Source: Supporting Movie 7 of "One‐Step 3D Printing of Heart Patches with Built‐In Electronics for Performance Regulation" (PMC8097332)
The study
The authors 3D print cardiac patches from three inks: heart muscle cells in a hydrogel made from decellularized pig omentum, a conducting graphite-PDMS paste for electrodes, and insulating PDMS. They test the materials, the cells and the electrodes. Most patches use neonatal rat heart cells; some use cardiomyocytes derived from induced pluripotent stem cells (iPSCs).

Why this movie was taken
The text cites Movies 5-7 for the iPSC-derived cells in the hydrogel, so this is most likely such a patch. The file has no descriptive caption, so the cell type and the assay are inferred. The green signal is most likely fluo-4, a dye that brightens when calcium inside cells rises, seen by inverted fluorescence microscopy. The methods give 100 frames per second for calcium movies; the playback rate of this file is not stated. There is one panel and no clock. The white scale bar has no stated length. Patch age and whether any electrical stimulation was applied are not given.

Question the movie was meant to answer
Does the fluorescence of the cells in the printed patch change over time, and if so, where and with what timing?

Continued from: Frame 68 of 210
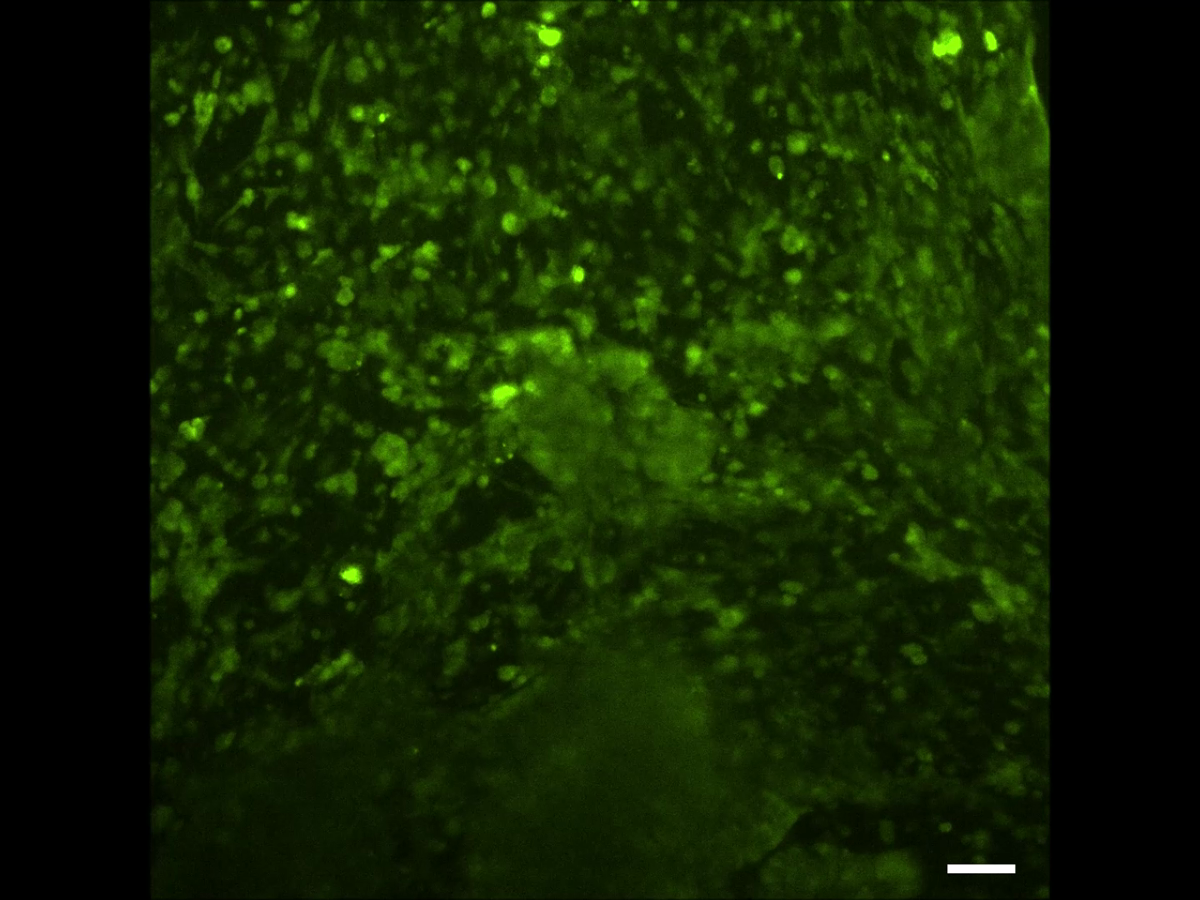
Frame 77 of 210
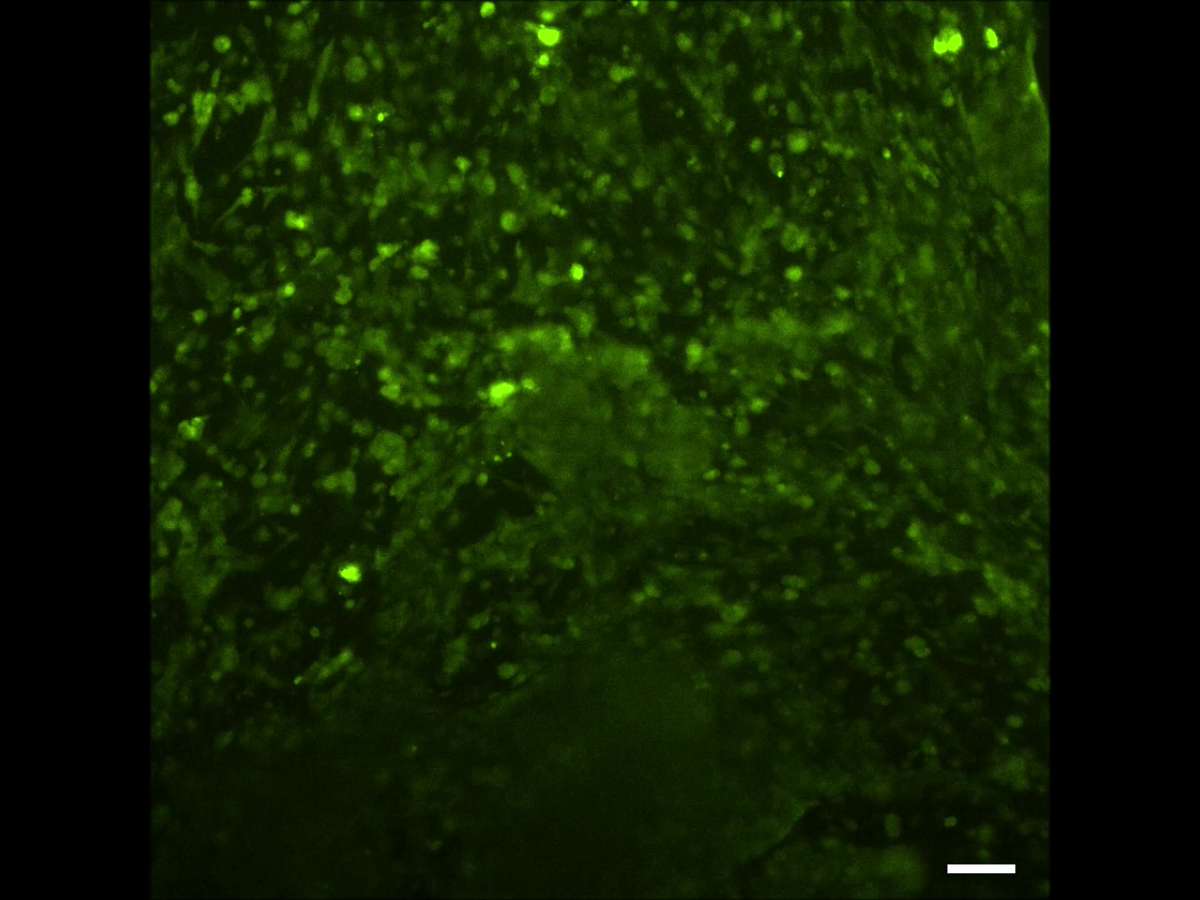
The calcium transient is now fading across nearly all the joined tissue, including the regions that fired last. The lobed cluster dims steadily until its lobes merge into the surroundings, and the deep mass, which had barely changed, loses much of its signal. The flank, first to recover, keeps falling, so SERCA and the exchanger probably now dominate throughout. The clump below the strand also fades from about frame 69, ending its solitary extra transient.

Relaxation has begun: cells below the cluster and on the flank side shift away from the deep mass, most clearly beside it, and its lower margin also moves outward, while cells on the opposite side move much less. This reverses the earlier pull, as expected when calcium leaves troponin and the stretched gel recoils. Defocus during that recoil may exaggerate the dimming, but many scattered cells hold nearly steady, so calcium removal remains the likelier main cause.

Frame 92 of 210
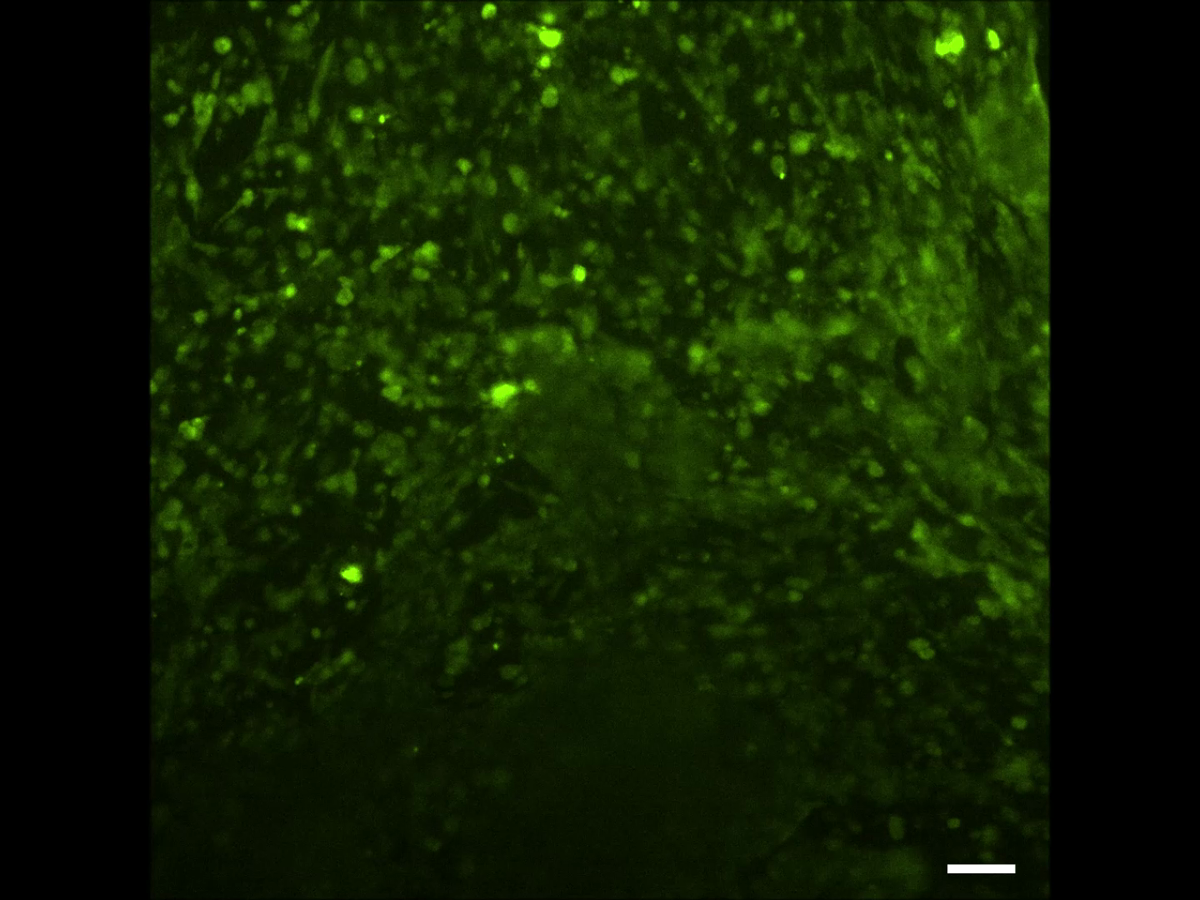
The joined tissue finishes recovering and then begins a new beat, again led by the clump below the strand. Through about frame 87 the lobed cluster and deep mass keep dimming, as calcium clearance would predict. The clump fires at frame 85, still 24 frames after its last onset. The lower end of the flank follows at 87 to 88, the strand core at about 89 and the dense margin tissue at 90. The cluster and deep mass are still dim, so a new upstroke overlaps the tail of the previous transient elsewhere.

The flank therefore repeats after 48 frames, exactly two clump cycles, with the same four-frame lead of the clump. This is what a fast local pacemaker would do if the flank, still refractory at the intervening beat, answered only every second impulse. A shared trigger out of view, or local pacing, could also produce it. Whether the cluster follows again will test conduction further.

By frame 92 cells on the flank side and near the deep mass have shifted slightly toward the clump side, as they did during its earlier beats. That is probably early contraction of the clump or of tissue beyond it, after the mass's recoil has ended.

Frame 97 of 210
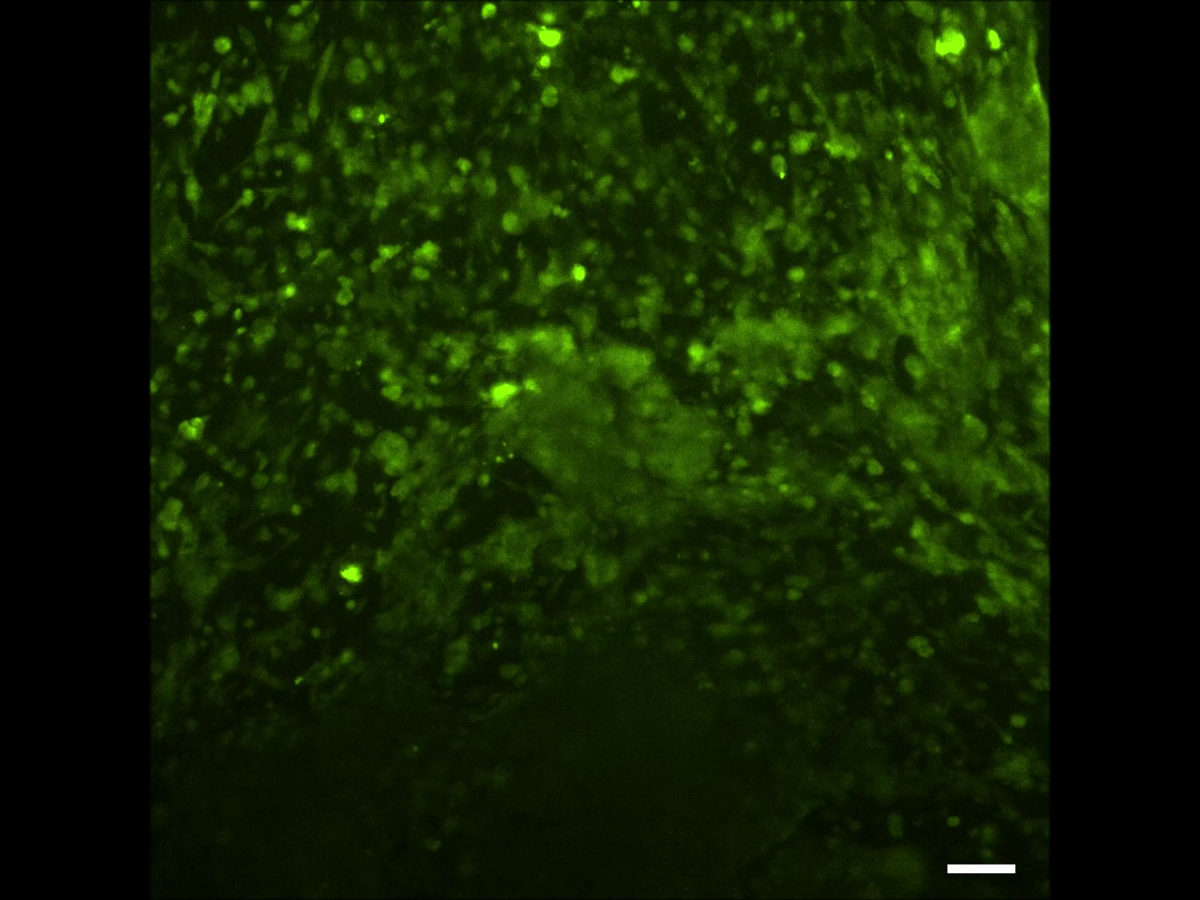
The lobed cluster has followed the flank again, so this patch repeats a flank-to-cluster activation sequence. The cluster is barely changed at frame 93, starts to brighten by 94, most evidently in the lobes nearer the flank, and shows its lobes clearly by 95 to 97. Clumps below and beyond it, and the patch of cells above, rise clearly from about 95. The strand-to-cluster delay is about five frames in both beats. That repeatable lag favours gap-junction conduction, with each region's L-type entry triggering its own sarcoplasmic reticulum release; unrelated pacemakers become less likely, though entrained ones could look similar.

The deep mass breaks the pattern: it is still dark at 97, whereas last beat it began to respond soon after the cluster. It was among the last regions to recover, so its cells may still be refractory, or conduction into it may be slower or blocked this time. Most cells barely move, so contraction again seems to lag the calcium rise.

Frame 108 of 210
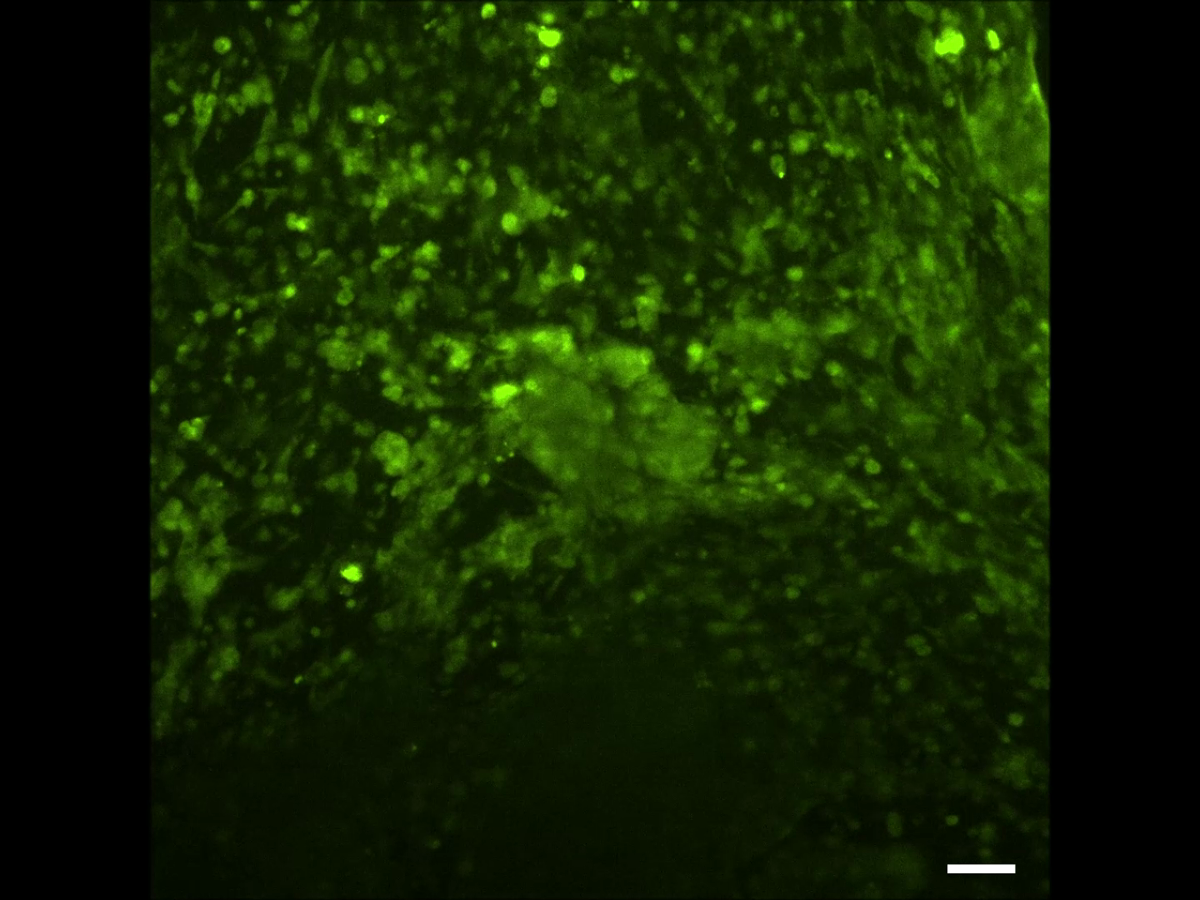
The calcium transient again reaches the side opposite the flank, but the deep mass fails to join. The lobed cluster keeps climbing throughout, steeply to about frame 103 and more slowly to 108. A clump on its far side brightens with it, and cells further out toward the opposite edge, which started at about 97 to 98, are still rising at 108. Meanwhile the strand-like flank peaks at about 101, the margin tissue at 104, and both dim. The order of firing repeats, which supports conduction through that part of the patch. The earlier recovery says less, because the strand again takes only about 12 frames to peak.

The deep mass stays dark some 14 frames after the cluster began to rise, and even loses a little signal; last beat it followed within a few frames. That makes slow conduction less likely and a dropped beat more so, if its cells were still refractory or weak coupling failed. An independent, slower rhythm remains possible.

Contraction this time is modest: cells below the strand and beside the dark mass are drawn toward the strand and cluster, most by about frame 103, while cells above and opposite hardly move. The large pull seen last beat is missing along with the mass's calcium rise, which supports the mass as the main source of that force.

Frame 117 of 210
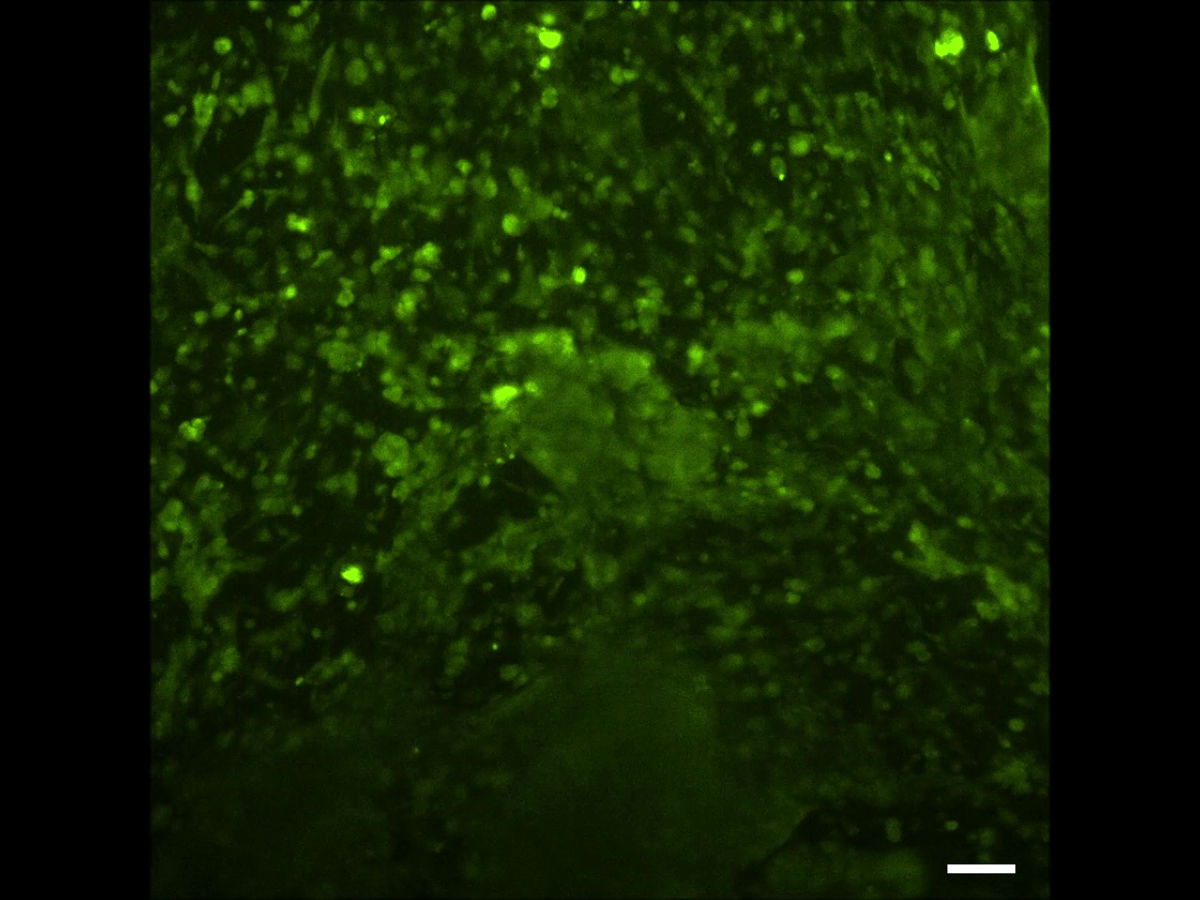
The deep mass fires after all, about 24 frames after the flank began this beat; last time it trailed by about 5. Its signal returns at frame 113 and strengthens through 117, while the lobed cluster, at its peak until about 112, now dims along with the strand-like flank, probably as SERCA and the exchanger clear their calcium. My "dropped beat" was therefore premature. Excitation may have crept in late through weakly coupled cells. Alternatively, the mass has its own slower rhythm, since its onsets lie about 67 frames apart, against 48 for the flank.

The clump below the strand fires again at frame 109, 24 frames after it led this beat. As in the previous beat, this second firing finds the flank about 20 frames into its transient and gets no response. A fast pacemaker with every second impulse blocked therefore explains both its early and its late brightening. The mass's onset matches no clump beat.

Many cells shift toward the deep mass, most of all those beside it. Because this starts within a few frames of the mass's upstroke, early contraction there is likelier than relaxation elsewhere.

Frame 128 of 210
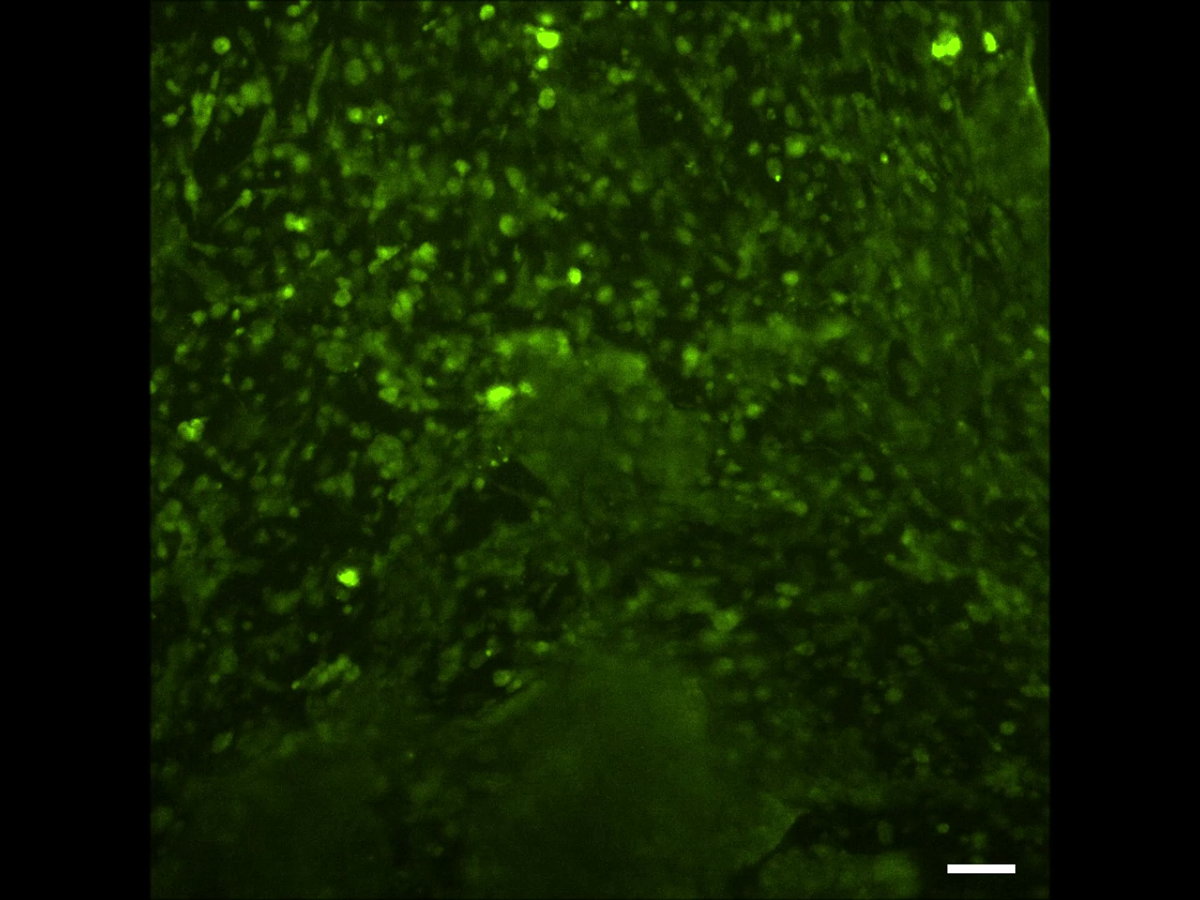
The deep mass is now completing its own late beat while the rest of the joined tissue recovers. Its signal rises steeply to about frame 124 and only slightly after that, as the lobed cluster dims until its lobes blur together and the strand-like flank keeps fading. The clump below the strand also dims from about 118 to 121, completing another of its extra transients.

The mass is also contracting: its lower margin draws inward, and cells above it and on the flank side move toward it, while cells on the upper opposite side barely shift. The pull is as large as in the first full beat, although the cluster and flank are relaxing, so the mass does not need them to generate it. Recoil from their beat should have carried flank-side cells outward. The mass is therefore probably working muscle, pulling passive neighbours through the gel.

A group of cells between mass and cluster, which rose within a frame or two of the mass, stays bright to 128. These cells follow the mass in this beat rather than the cluster, so they are probably coupled to it. This supports out-of-step beating, but cannot alone separate delayed conduction from an independent rhythm.

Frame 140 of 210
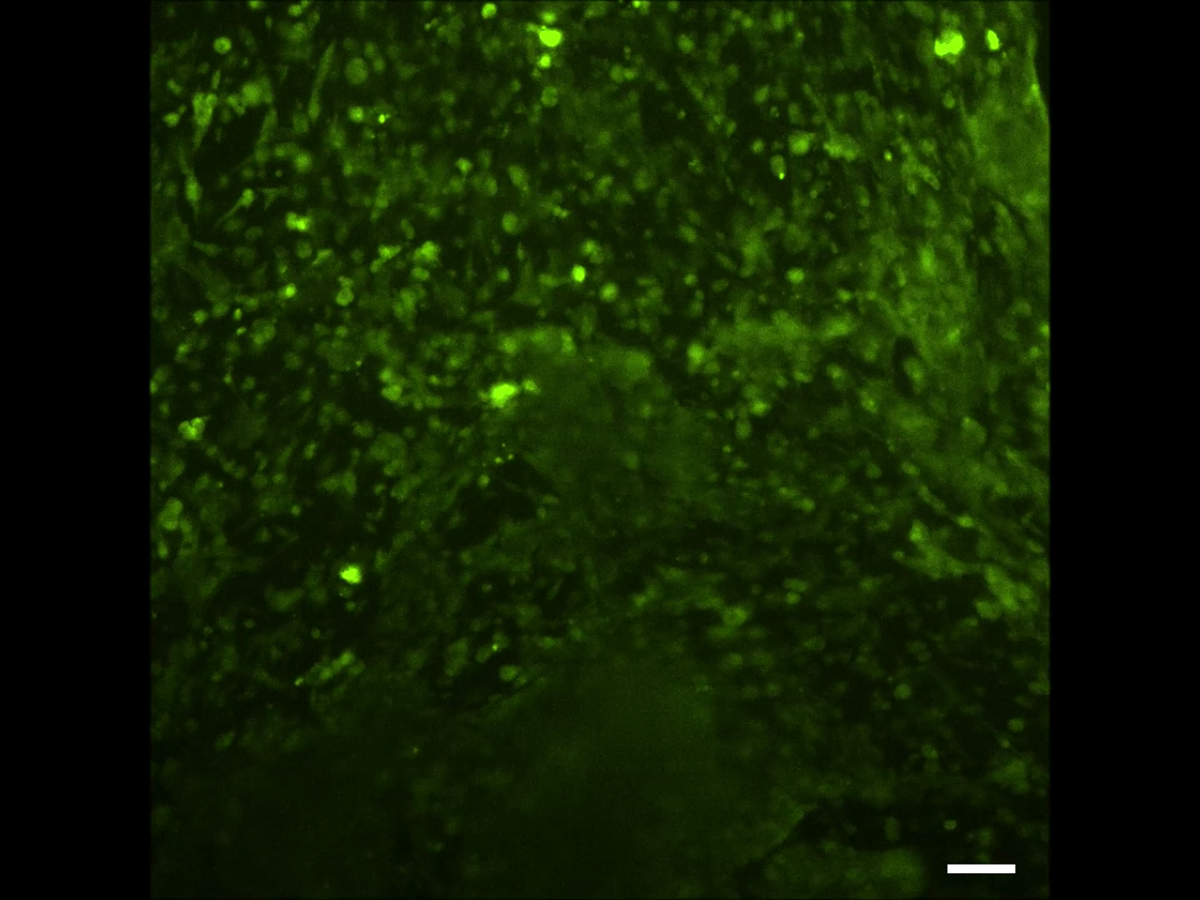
The clump below the strand launches the flank's third beat on schedule while the deep mass recovers from its late one. The clump brightens at frame 133, again 24 frames after its last onset; the lower strand and strand core follow at 136 to 137, and the dense margin tissue at 137 to 138. Flank onsets thus remain 48 frames apart, and the clump has led each by about four frames. Three repeats of that lead make it the likely trigger, with the flank answering every second clump beat. The clump could itself be driven by tissue out of view or by local pacing.

A band of cells on the cluster side of the strand joins at about 139, but the lobed cluster is still dim, as its usual lag of about five frames predicts.

The deep mass dims from about 132, probably as SERCA and the exchanger clear its calcium. Its lower margin and the neighbouring flank-side cells move outward, reversing the earlier pull. This recoil as it loses calcium supports the mass being contractile, though defocus may add to the dimming.

